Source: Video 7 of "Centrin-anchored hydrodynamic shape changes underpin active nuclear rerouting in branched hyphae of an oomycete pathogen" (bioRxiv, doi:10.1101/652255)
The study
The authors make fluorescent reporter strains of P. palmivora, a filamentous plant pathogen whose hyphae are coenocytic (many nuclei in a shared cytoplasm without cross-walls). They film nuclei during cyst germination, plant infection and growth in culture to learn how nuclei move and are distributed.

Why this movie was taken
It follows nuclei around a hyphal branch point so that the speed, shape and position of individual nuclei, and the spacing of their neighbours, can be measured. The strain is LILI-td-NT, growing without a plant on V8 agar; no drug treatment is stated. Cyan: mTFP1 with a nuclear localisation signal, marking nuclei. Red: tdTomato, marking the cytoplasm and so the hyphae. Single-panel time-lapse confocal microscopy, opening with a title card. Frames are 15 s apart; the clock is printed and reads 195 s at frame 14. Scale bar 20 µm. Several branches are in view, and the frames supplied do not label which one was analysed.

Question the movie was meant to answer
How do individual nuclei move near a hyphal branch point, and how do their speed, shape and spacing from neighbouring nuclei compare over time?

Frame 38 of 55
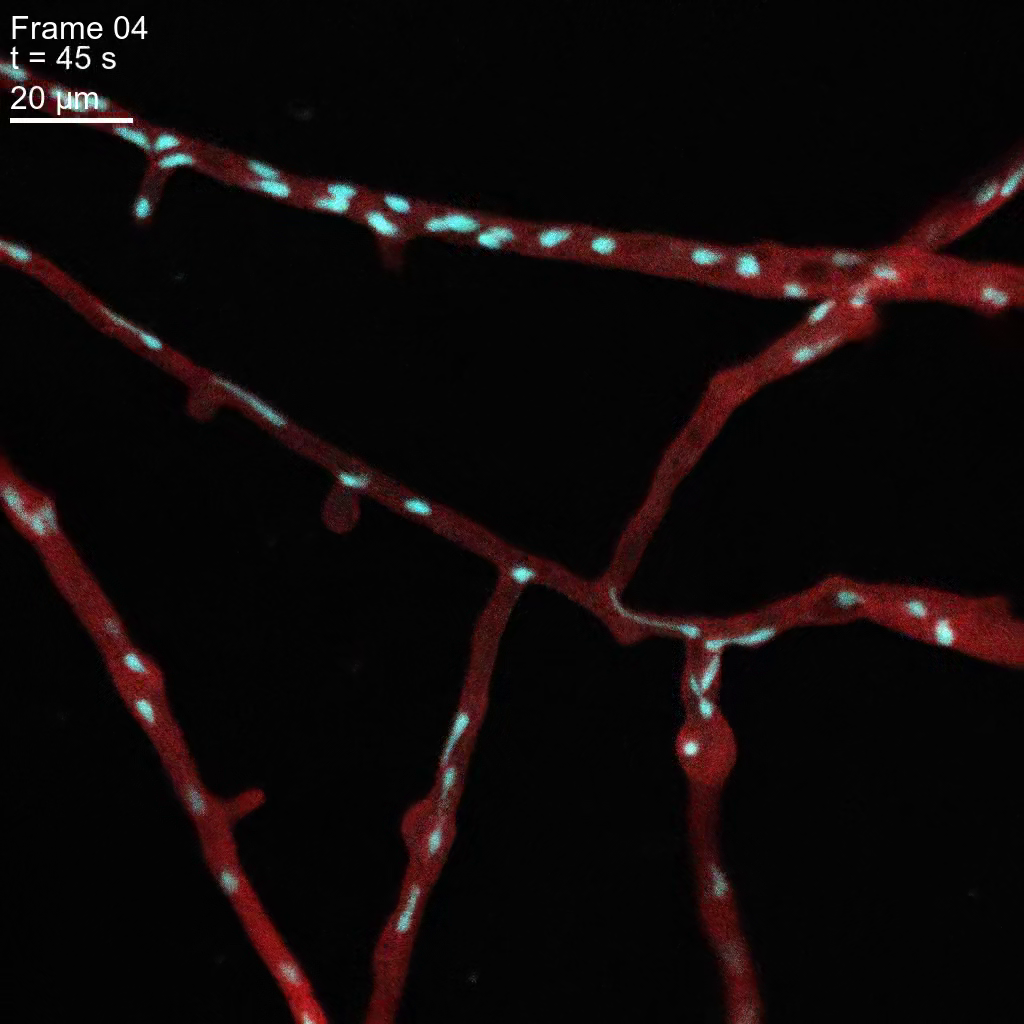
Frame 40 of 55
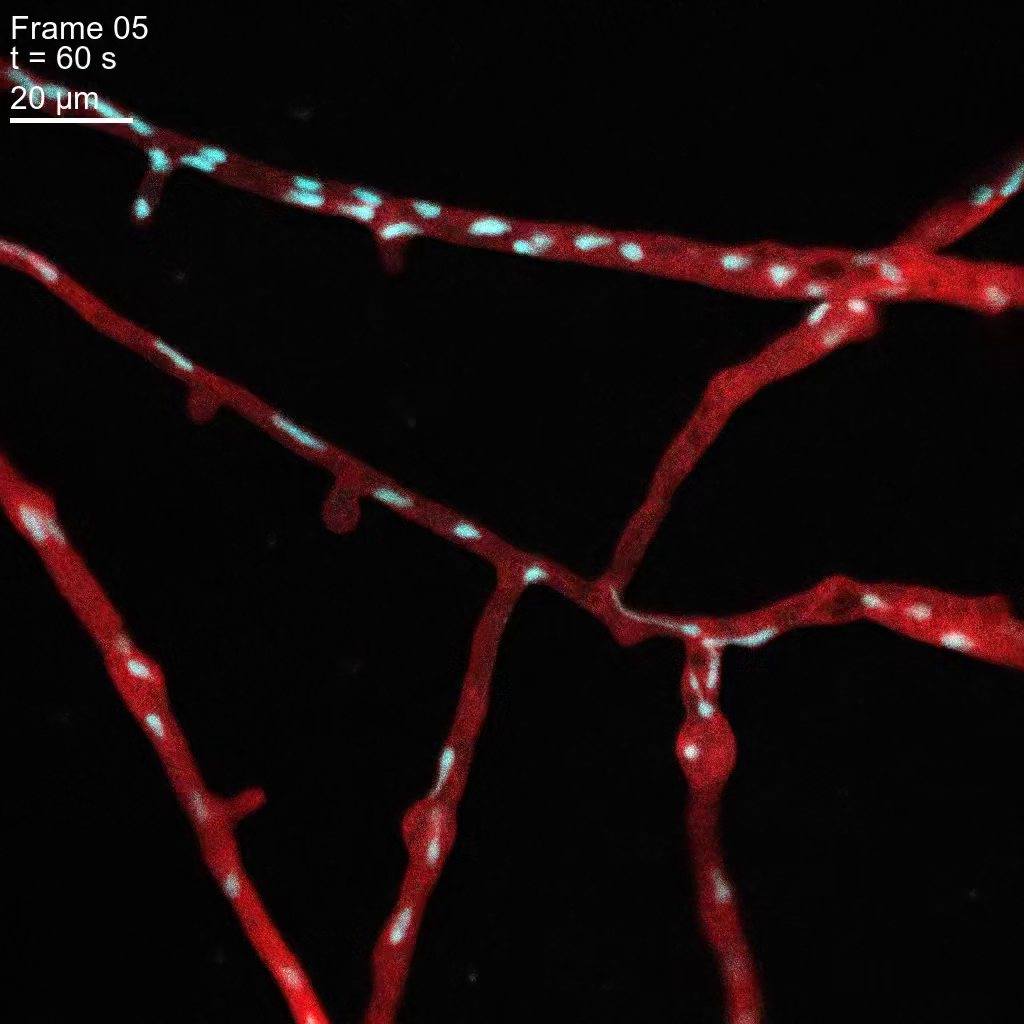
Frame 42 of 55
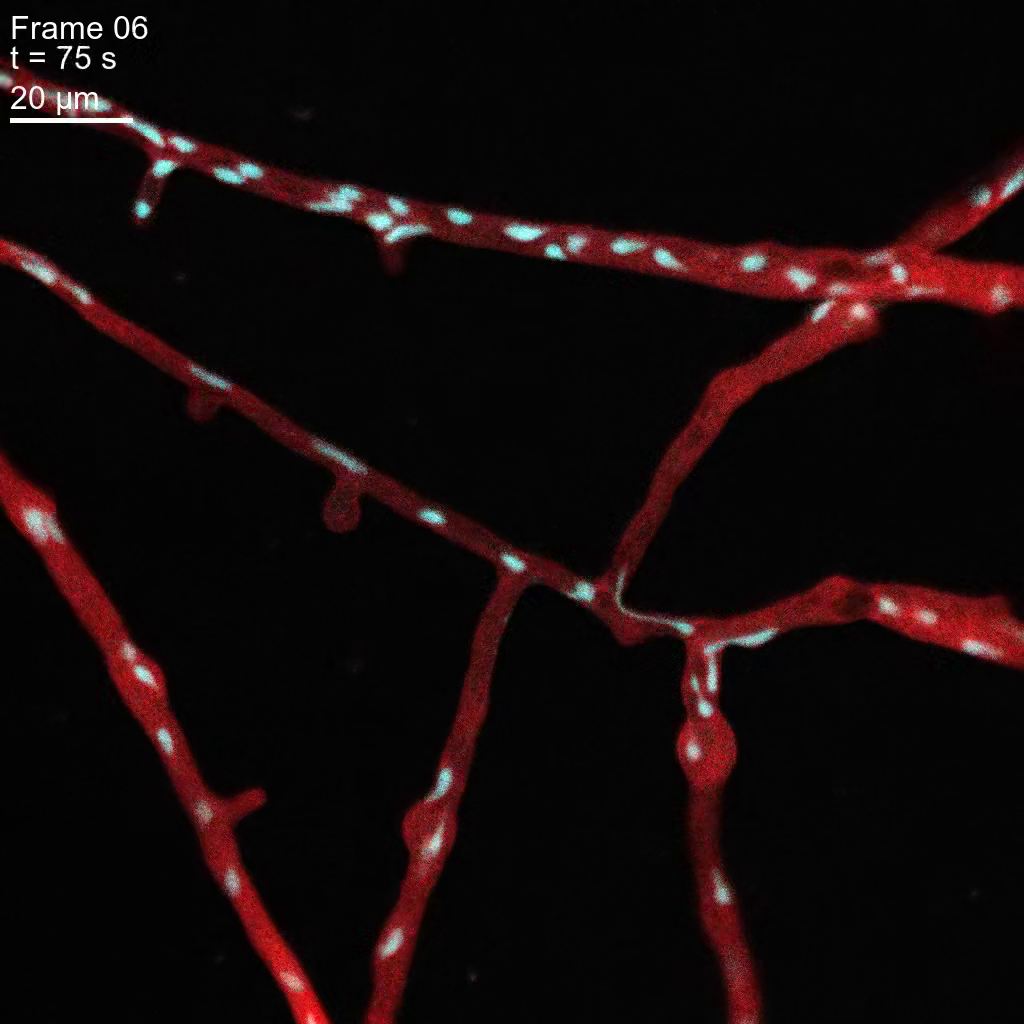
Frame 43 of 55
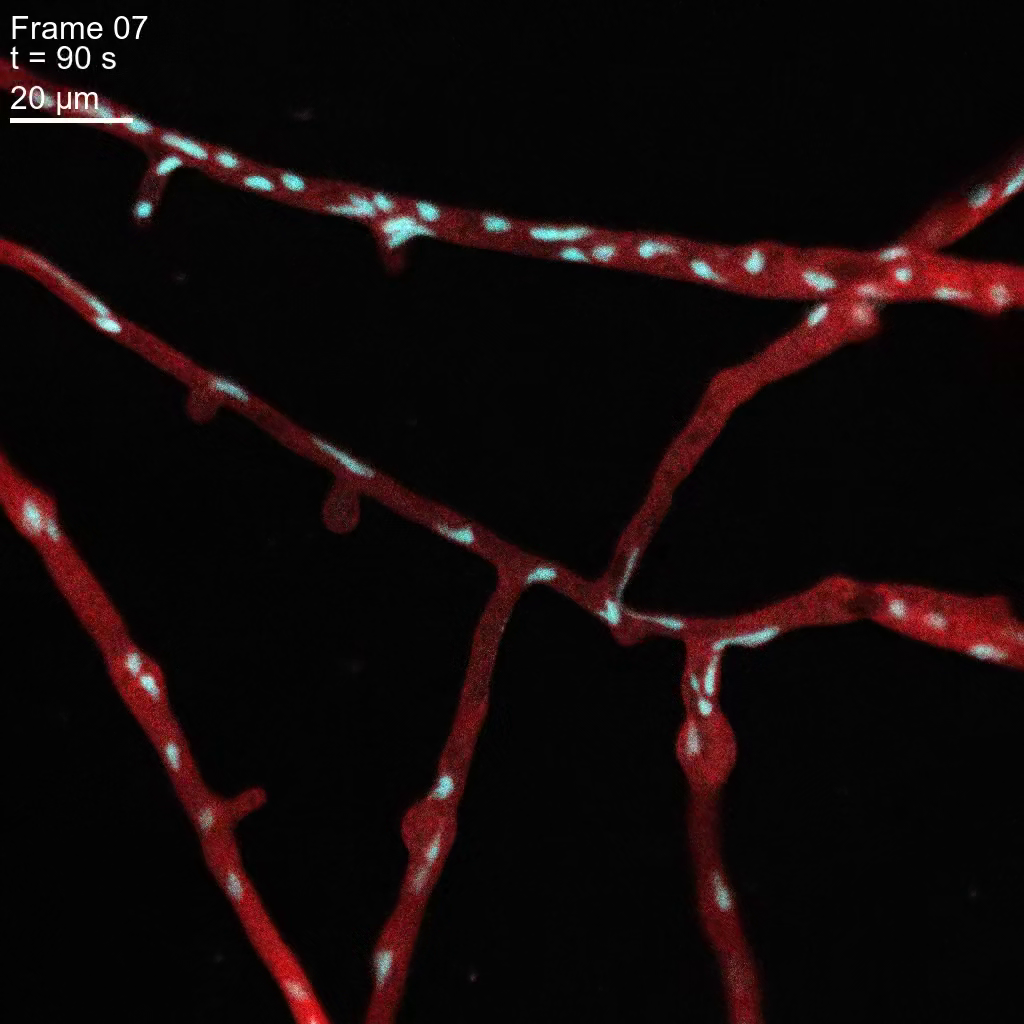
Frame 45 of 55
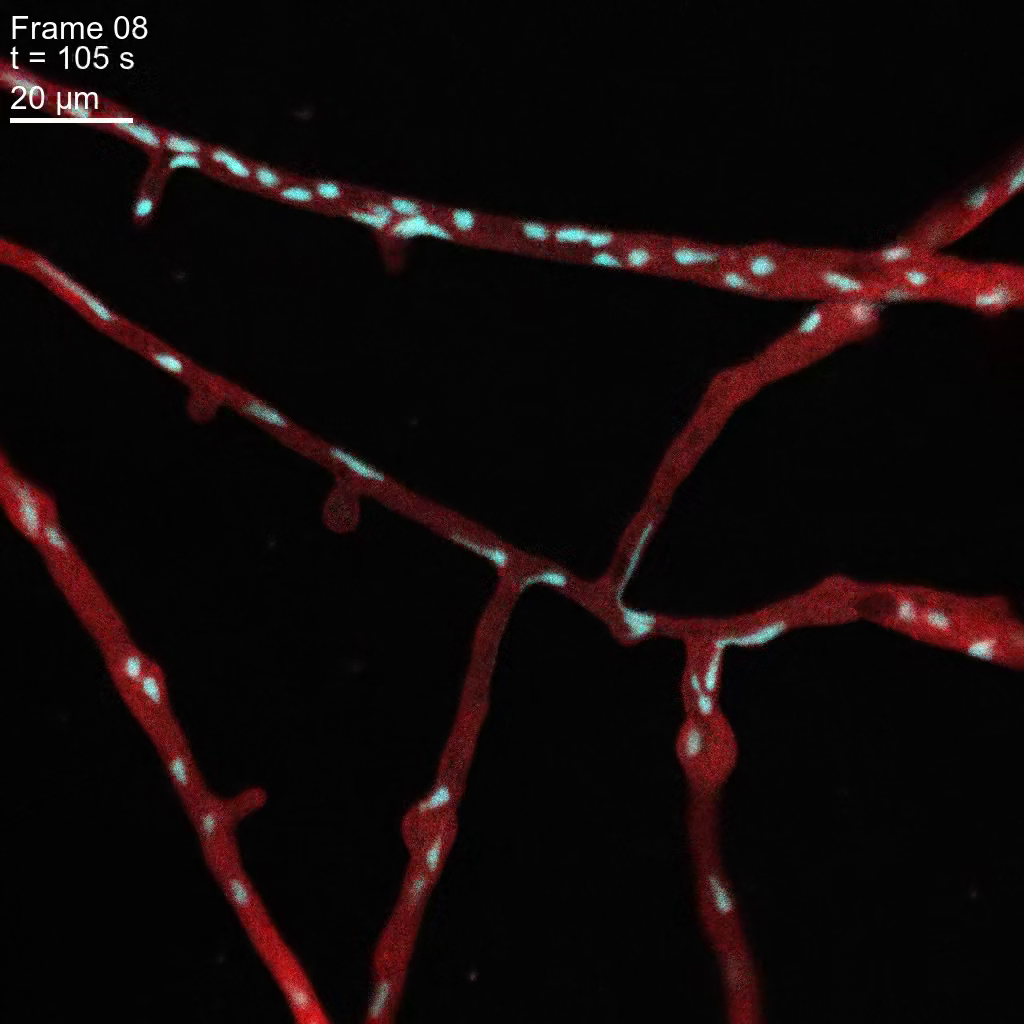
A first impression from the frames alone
A threadlike nucleus swaps leading ends and turns a corner tip first. The thick end stays near the next branch while the thin end probes back, swings into the connecting branch, climbs it, and the body then follows round the corner. The nucleus reaches about 15-16 µm, several times the length of compact neighbours, and later shortens. The tip extends before the body leaves, so deformation comes before the route change. This looks like a pull focused on one point of the envelope with a hold at the other end. Flow dividing at the corner could also draw out a thread.

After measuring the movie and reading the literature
Stretched nucleus rounds a corner tip first
A nucleus drawn into a thin thread sends its fine tip round a corner into a side branch well before its thick end follows; this same nucleus is already tracked and explained in the source paper (Figure 5, nucleus N2).

The cause cannot be tested here: the strain has no centrosome or microtubule label, and flow in the nucleus's own segment was not measured while it was stretched and held. What can be seen is the order of events.

In this coenocytic hypha one nucleus is drawn into a thread between two junctions, and its fine tip turns into a connecting branch before its thick end lets go. Traced along its path it is 16-20 um long through 75 s, about four times the 4.7 um median in a neighbouring hypha. The tip is in the branch mouth at 45 s and 5 um up it at 75 s, while the thick end moves only about a micrometre between 15 and 60 s. The body then follows and shortens to about 9 um. Drift and duplicate frames do not explain this. Of three nuclei I followed into branches, two went in tip first as threads and one as a compact body.

Two details fail or weaken. The 'swap of leading ends' is not seen. The backward probing is about 2 um and depends on the cut-off. At 90-105 s another nucleus overlaps, and signal sums only support, not prove, which body climbs.

A pull at one pole is the better account. Nuclei nearby travel rightwards, one past the very corner, while the tip goes the other way and then up the branch. The paper adds Centrin2 at the tips of stretched nuclei and a fall in stretched nuclei with benomyl. But once in the branch the tip climbs at 0.33 um/s, the same as after shortening and near the 0.29 um/s of nuclei ahead, and in the Video 5 case the tip points with the drawn flow. Flow may therefore do the carrying. This partly meets the first reader's own refutation condition, although with nuclei as markers rather than tracers.

The event is not new. It is nucleus N2 of Figure 5; the text assigns stretching to force at one envelope pole and Figure 8B draws tip-first branch entry. Figure 4C, from a movie where I saw it again (1 of 4 opened), and Figure 7F show similar cases. The journal version repeats the account (PMC6775453). What remains is a separate measurement of the two ends, in one nucleus.

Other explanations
1. Dividing flow draws out the tip while the other end is stuck: about 30% as the whole account; about 60% that it contributes to the climb. For: tip speed equals that of compact nuclei in the branch; the Video 5 case points with the flow. Against: the nucleus passing the corner goes right, not up the branch; N1 returns against the stream. Dark red bodies do not ride with the tip but may be anchored. Not excluded.
2. Two nuclei in a row, or bodies exchanged at 90-105 s: about 5%. One continuous thread at 0-75 s with signal of 47,293 (45 s) and 52,068 (75 s), as for one nucleus; overlap at 90-105 s leaves some doubt.
3. Dividing nucleus: under 3%. Dividing forms in Fig. S9 are dumbbells with a centrosome at each end; N2 has one thick end and becomes one nucleus.
4. Squeezing through a narrow tube: under 5%; compact neighbours pass the same place.
5. Drift or repeated frames: excluded.

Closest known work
PMC6775453 (mBio 2019; opened in passages) is the published source: same movie, same nucleus N2, same account of stretching and rerouting. Left as new: only the separate measurement of tip and thick end and the comparison with branch transport, in one nucleus. Preprint 10.1101/652255 (opened in parts): same. PMC4767323 (Candida hyphae; not opened, abstract seen): nuclear migration differs between branched and unbranched hyphae; no tip-first thread in the part seen. No other hit in checks was nearer.

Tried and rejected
Red-channel kymograph for flow speed: no consistent moving streaks, not used. Threshold lengths before 45 s merge N2 with neighbours; path tracing used. Thick-end peak at 0 s and from 105 s is contaminated by neighbours. Tip position at cut-off 65 fails at 15-30 s. My earlier firm statement of an upstream creep for 30 s is withdrawn to 'weak'. Search for a swap of ends: none seen.

